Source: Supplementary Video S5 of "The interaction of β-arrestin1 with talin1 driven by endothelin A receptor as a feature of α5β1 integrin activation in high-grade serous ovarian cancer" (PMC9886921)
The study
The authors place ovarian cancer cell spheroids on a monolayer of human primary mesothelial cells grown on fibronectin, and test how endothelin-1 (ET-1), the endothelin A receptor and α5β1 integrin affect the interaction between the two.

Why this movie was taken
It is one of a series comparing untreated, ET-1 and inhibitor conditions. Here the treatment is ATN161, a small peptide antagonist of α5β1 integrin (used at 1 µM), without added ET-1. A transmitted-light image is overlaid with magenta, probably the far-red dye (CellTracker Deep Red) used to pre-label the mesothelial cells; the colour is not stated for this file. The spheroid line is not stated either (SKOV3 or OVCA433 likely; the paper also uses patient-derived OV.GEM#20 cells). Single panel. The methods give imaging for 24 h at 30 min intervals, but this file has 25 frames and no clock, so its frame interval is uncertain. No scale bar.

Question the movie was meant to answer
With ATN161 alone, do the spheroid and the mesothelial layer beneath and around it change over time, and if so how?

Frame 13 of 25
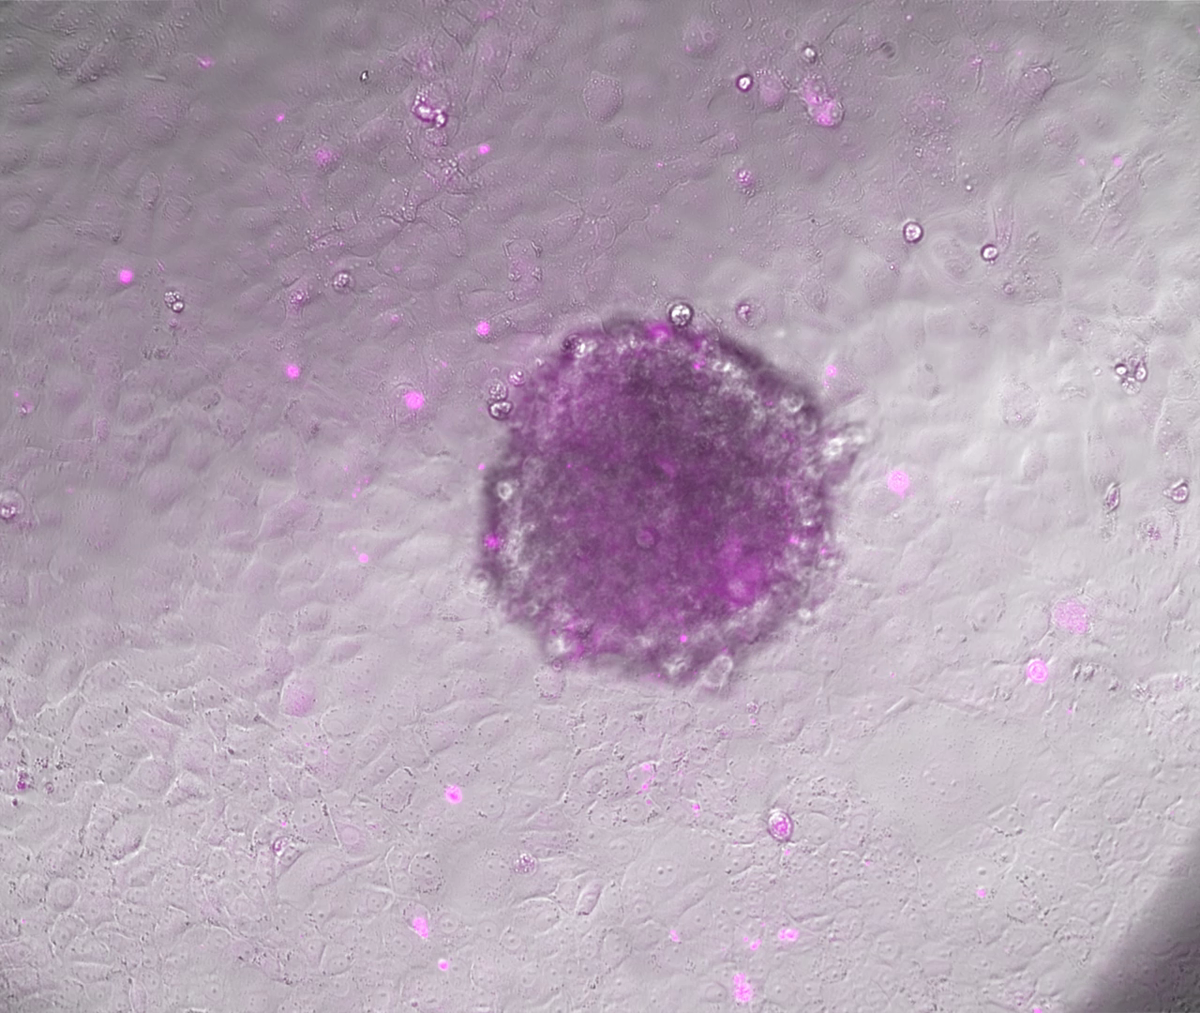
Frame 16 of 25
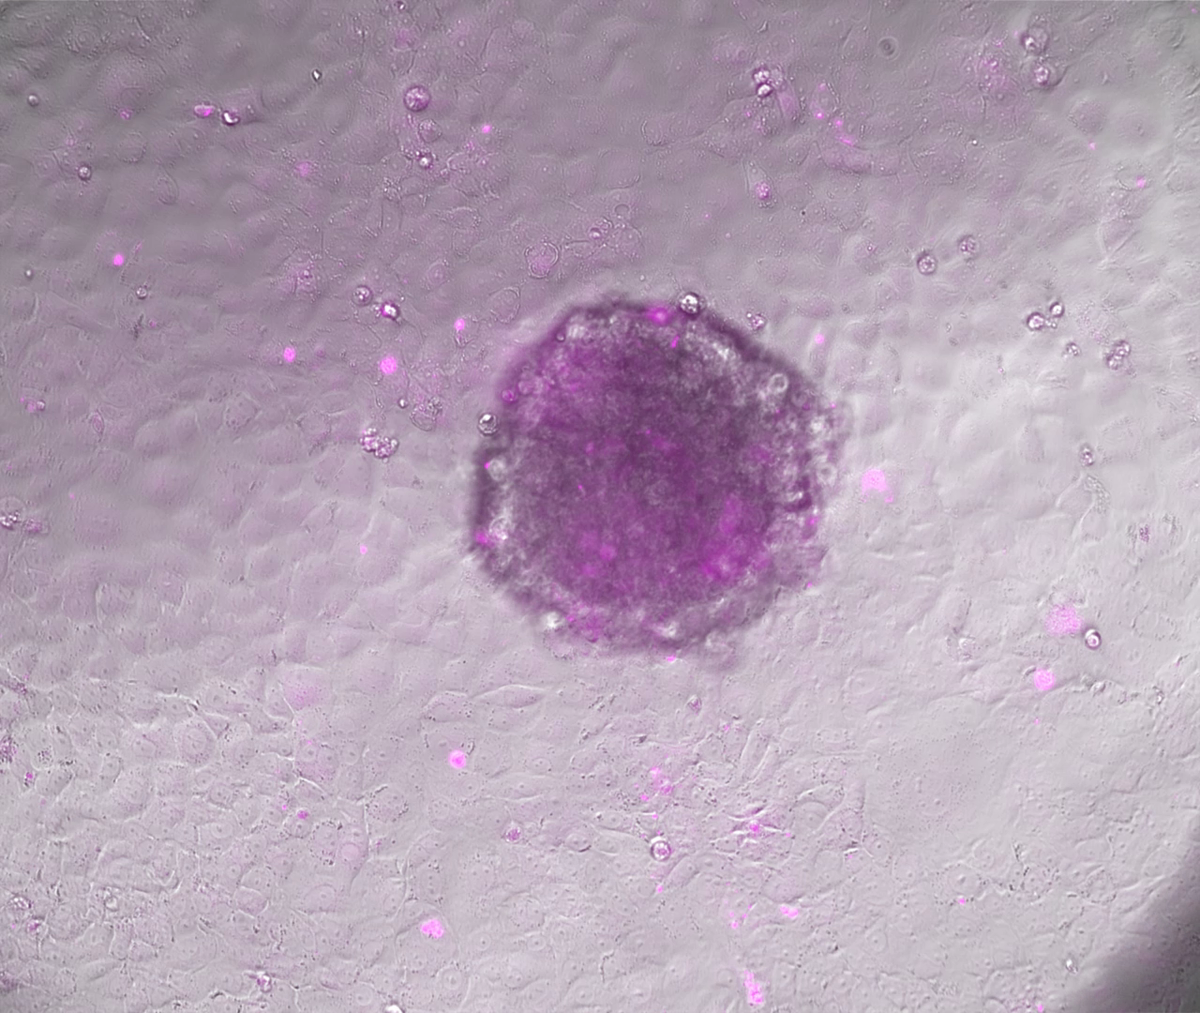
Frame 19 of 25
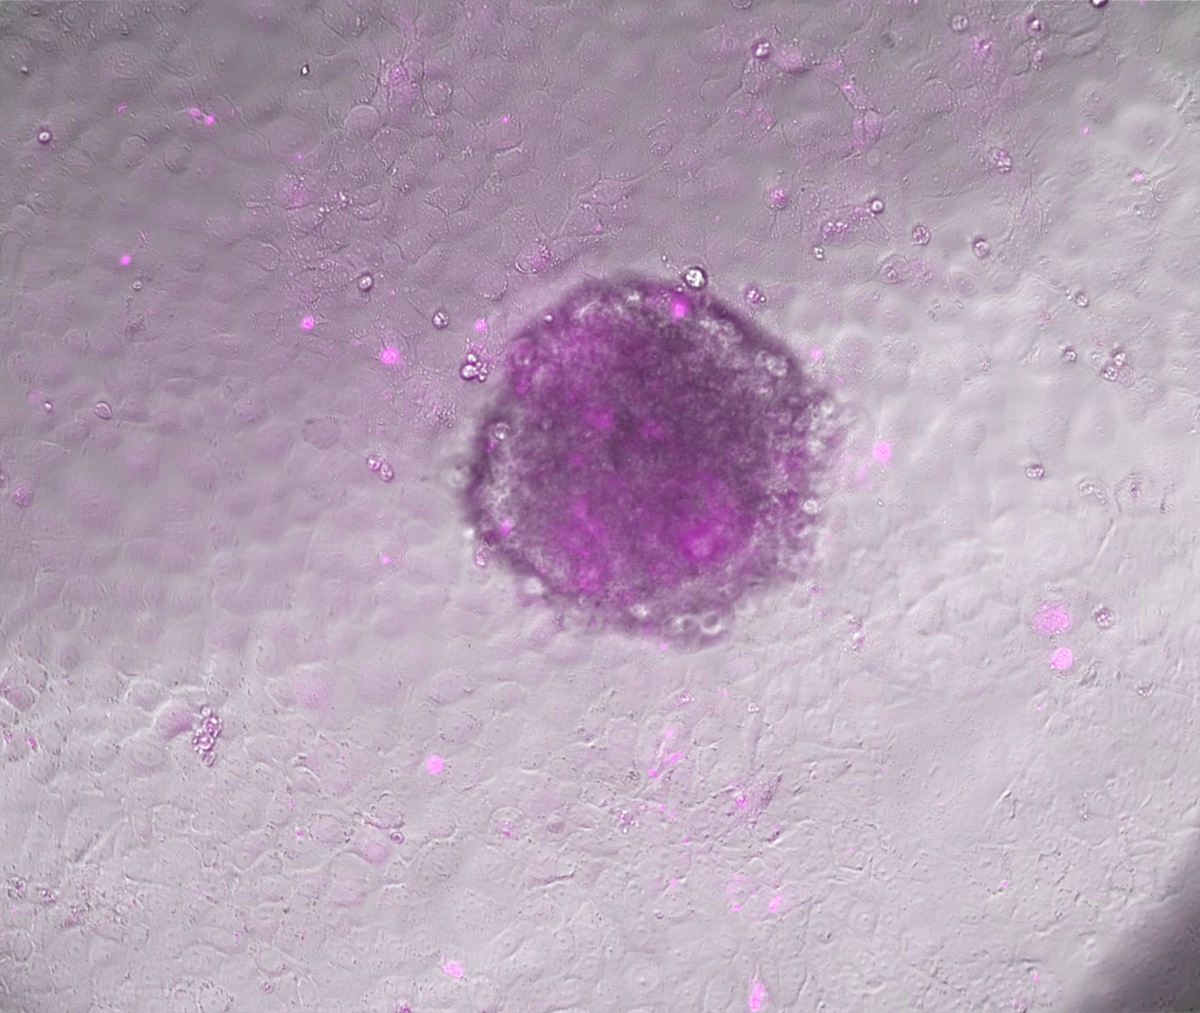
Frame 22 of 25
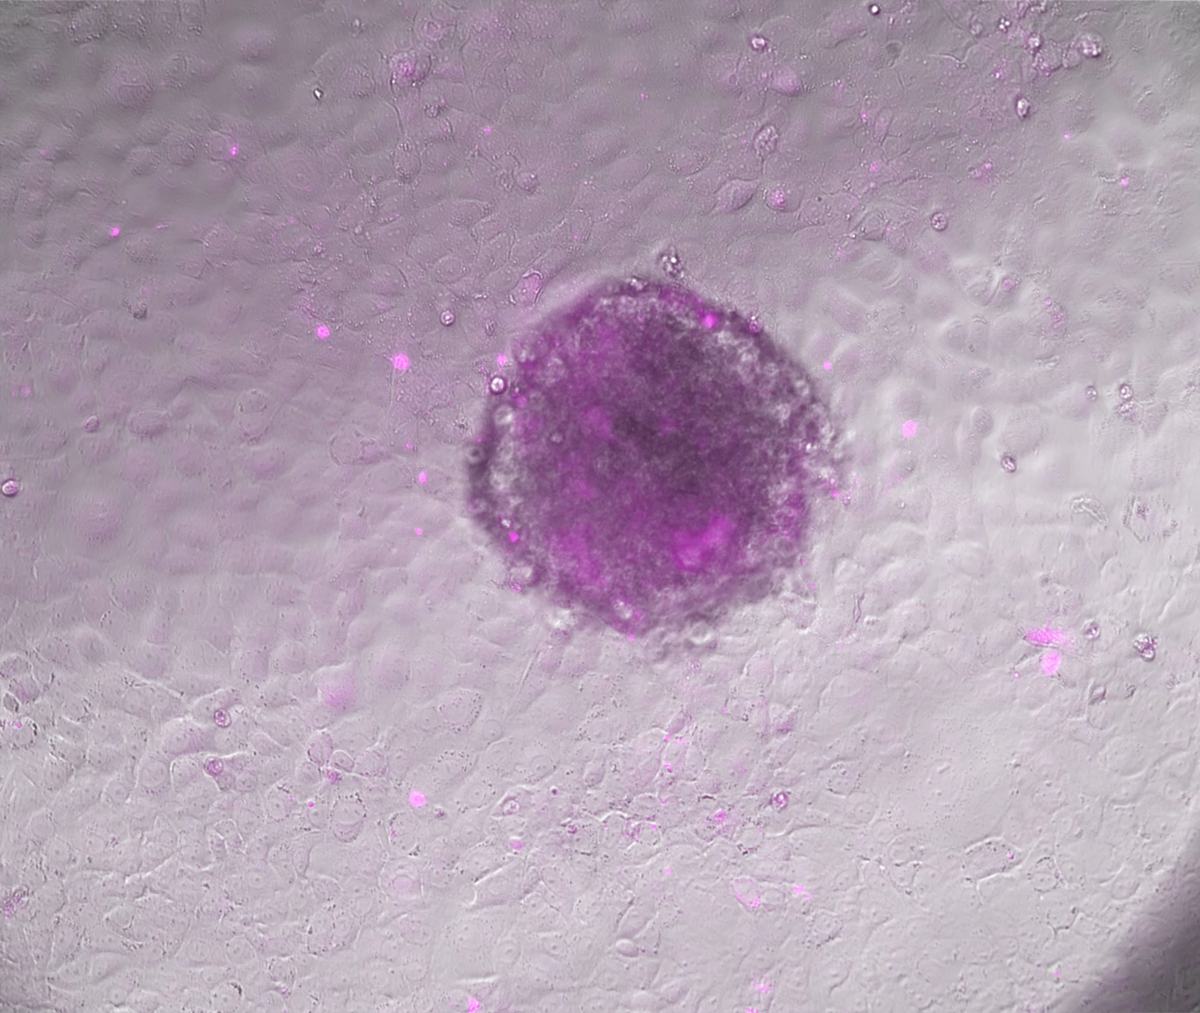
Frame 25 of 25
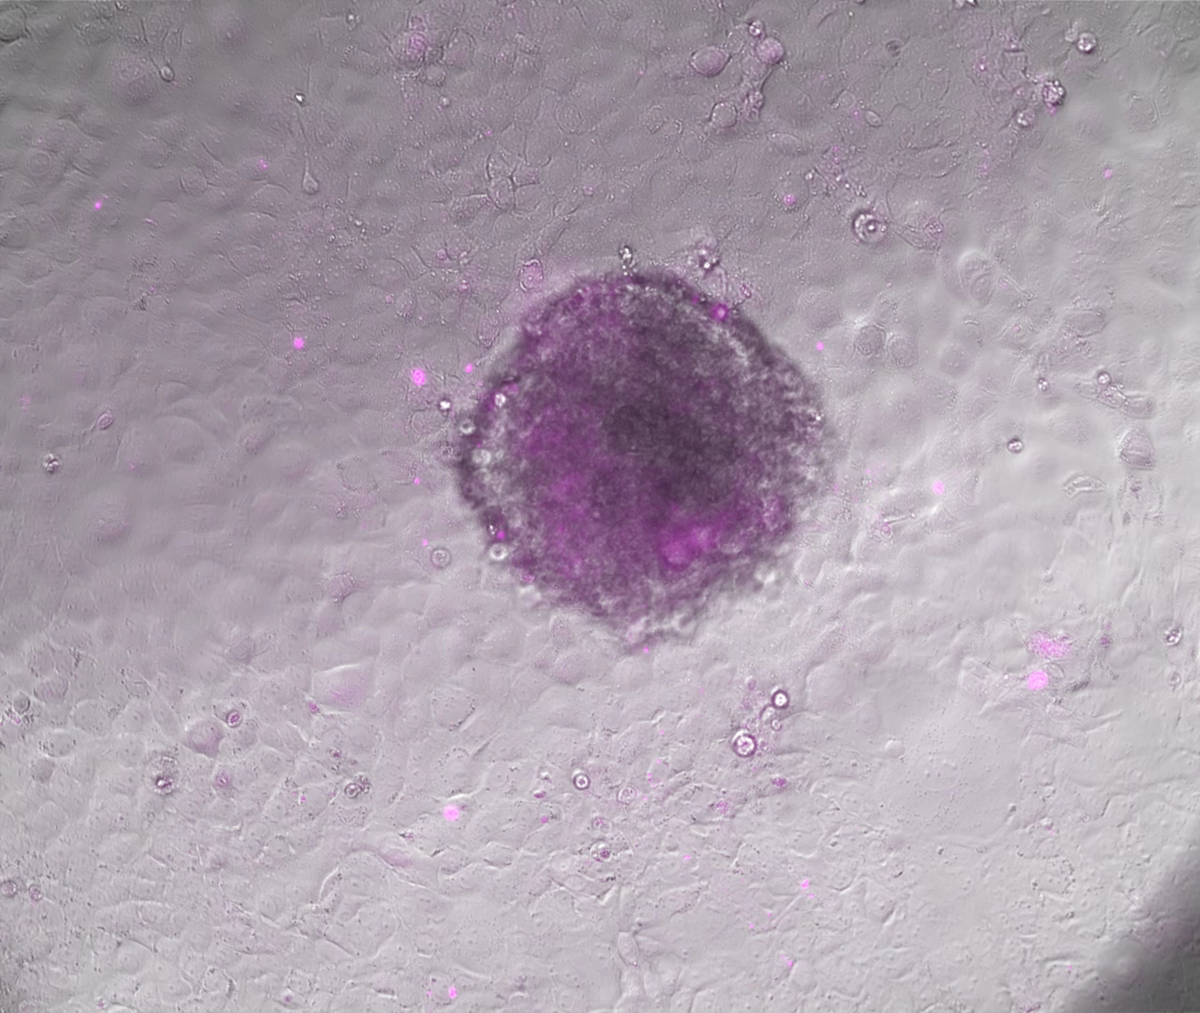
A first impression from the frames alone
A dye-poor gap opens inside the footprint while the spheroid neither spreads nor clears cells at its edge. Frames: a dim spot is visible by frame 19, clear by 20, and grows to an irregular dye-poor area about a third of the spheroid's diameter long by 25. Spheroid width barely changes and the sheet outside stays continuous. Knowledge: in related assays, integrin and actomyosin traction drives clearance, often together with spreading. Inference: the mesothelium can part from the inside despite ATN161, through centripetal contraction using other integrins, mesothelial retraction, or local death. The drop also suggests that much of the dye seen here comes from the layer, because haze from the spheroid should not vanish locally. Confidence is moderate; the delay cannot be credited to ATN161 from one spheroid.

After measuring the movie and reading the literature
Late small hole opens under ATN161-treated tumour spheroid
Late in the movie a small gap opens in the lining-cell layer under the tumour ball although the ball does not spread; the paper itself outlines and measures this hole as its clearance readout.

What cannot be shown comes first: there is one ATN161-alone spheroid, no z-section, death marker or force measurement for it, so neither the cause of the gap nor any delay due to ATN161 can be tested here.

The event itself holds (1 of 1 movie). In this assay, clearance is scored as the unlabelled hole in a dye-labelled mesothelial layer under a spheroid. Signal at the gap falls from 0.94 to 0.47 of a reference area in the same footprint between frames 19 and 25, while transmitted light there barely changes. The gap is about a third to a half of the spheroid diameter long, depending on threshold. Spheroid width is unchanged and its area falls about 11%.

The overlay needs care. Its magenta depends on how dark the transmitted image is, as in a screen blend, so the generally magenta spheroid is largely a display effect. Undoing the blend keeps this gap: the same spot of the layer, inside the footprint throughout, goes from 1.39 of the surrounding level at frame 18 to 0.89 at frame 25. The correction also reveals the large hole in the ATN161+ET-1 movie, matching the paper's outline, and almost none in AMB+ATN161, where the paper outlines only a tiny one. Against the reading, the gap is shallow, places outside the spheroid are darker, scattered low pixels exist at frame 1 (3.1% against 4.3% at the end), and registration is imprecise. The reader's argument about haze is unsafe.

Holes inside the footprint also appear in 4 of 5 other movies: control, ET-1, ATN161+ET-1 and Y27632. In this small set, opening beneath the spheroid is ordinary, not particular to ATN161.

The paper already has it. Figure 6C shows what looks like this field with the hole outlined and plots ATN161 at roughly 0.1-0.35 of spheroid area, near control. The Methods define the readout as the non-fluorescent area underneath the spheroid; PMC10804625 uses the same readout. The paper claims that ATN161 blocks the ET-1-induced increase, so a modest basal hole does not contradict it.

On mechanism, bright clumps rim the gap and footprint dye relative to surroundings stays at 1.41-1.50. This hints at bunching, but weakly: a gap of about 4% would hardly change that mean, and haze could hold it flat.

Verdict: a real event, correctly seen, its cause untested, already in the source paper.

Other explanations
(1) Overlay artefact alone: explains the general magenta tint of the spheroid, not the gap, which survives correction and is in the fluorescence-only figure; about 5%. (2) Spheroid drift over a pre-existing gap: the spheroid moves about 70 px relative to the layer, but the same layer spot was inside the footprint and at 1.11-1.39 of surrounding level from f1 to f18; about 3%; caveat, registration is imprecise. (3) Local mesothelial death or detachment as the cause of the true hole: cannot be excluded; about 30%. (4) Bleaching or focus: global dimming in f24-25, but the fall is local, relative and begins by f20; about 5%. (5) A delay caused by ATN161: cannot be told, one spheroid. Against it, with ATN161+ET-1 a hole is open by f7 of 25. (6) Light absorbed by a thicker spheroid region: transmitted light in the gap barely changes; about 2%.

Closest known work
Nearest: PMC9886921 (source, opened): apparently the same spheroid and the same hole, outlined and measured; only end points are shown, so what is left as new is the onset near f20 of 25 in one spheroid. PMC10804625 (opened at passages): OVCAR-3/SKOV3 spheroids, same readout at 24 h, HDAC inhibitor in place of ATN161. PMC8337086 (opened at passages): mesothelial retraction during clearance, topological defects and holes; no ATN161. PMC12110144 (opened at passages): endometriosis-spheroid clearance assay; no ATN161 in the passages read. PMC3269166 (Iwanicki 2011): tried, not available, so not compared.

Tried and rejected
Additive magenta as a dye measure: rejected, it depends on transmitted brightness. First segmentation call returned nothing, replaced. Timing comparison with CTR, ET-1, AMB+ATN161, Y27632: rejected; those files have 121-361 frames, and the two checked (CTR, AMB+ATN161) are mostly near-duplicate frames. My earlier statement that the gap site lay outside or at the edge of the footprint at f1 was wrong: it was at 0.51 R. ATN161-specific delay: untestable with one spheroid.

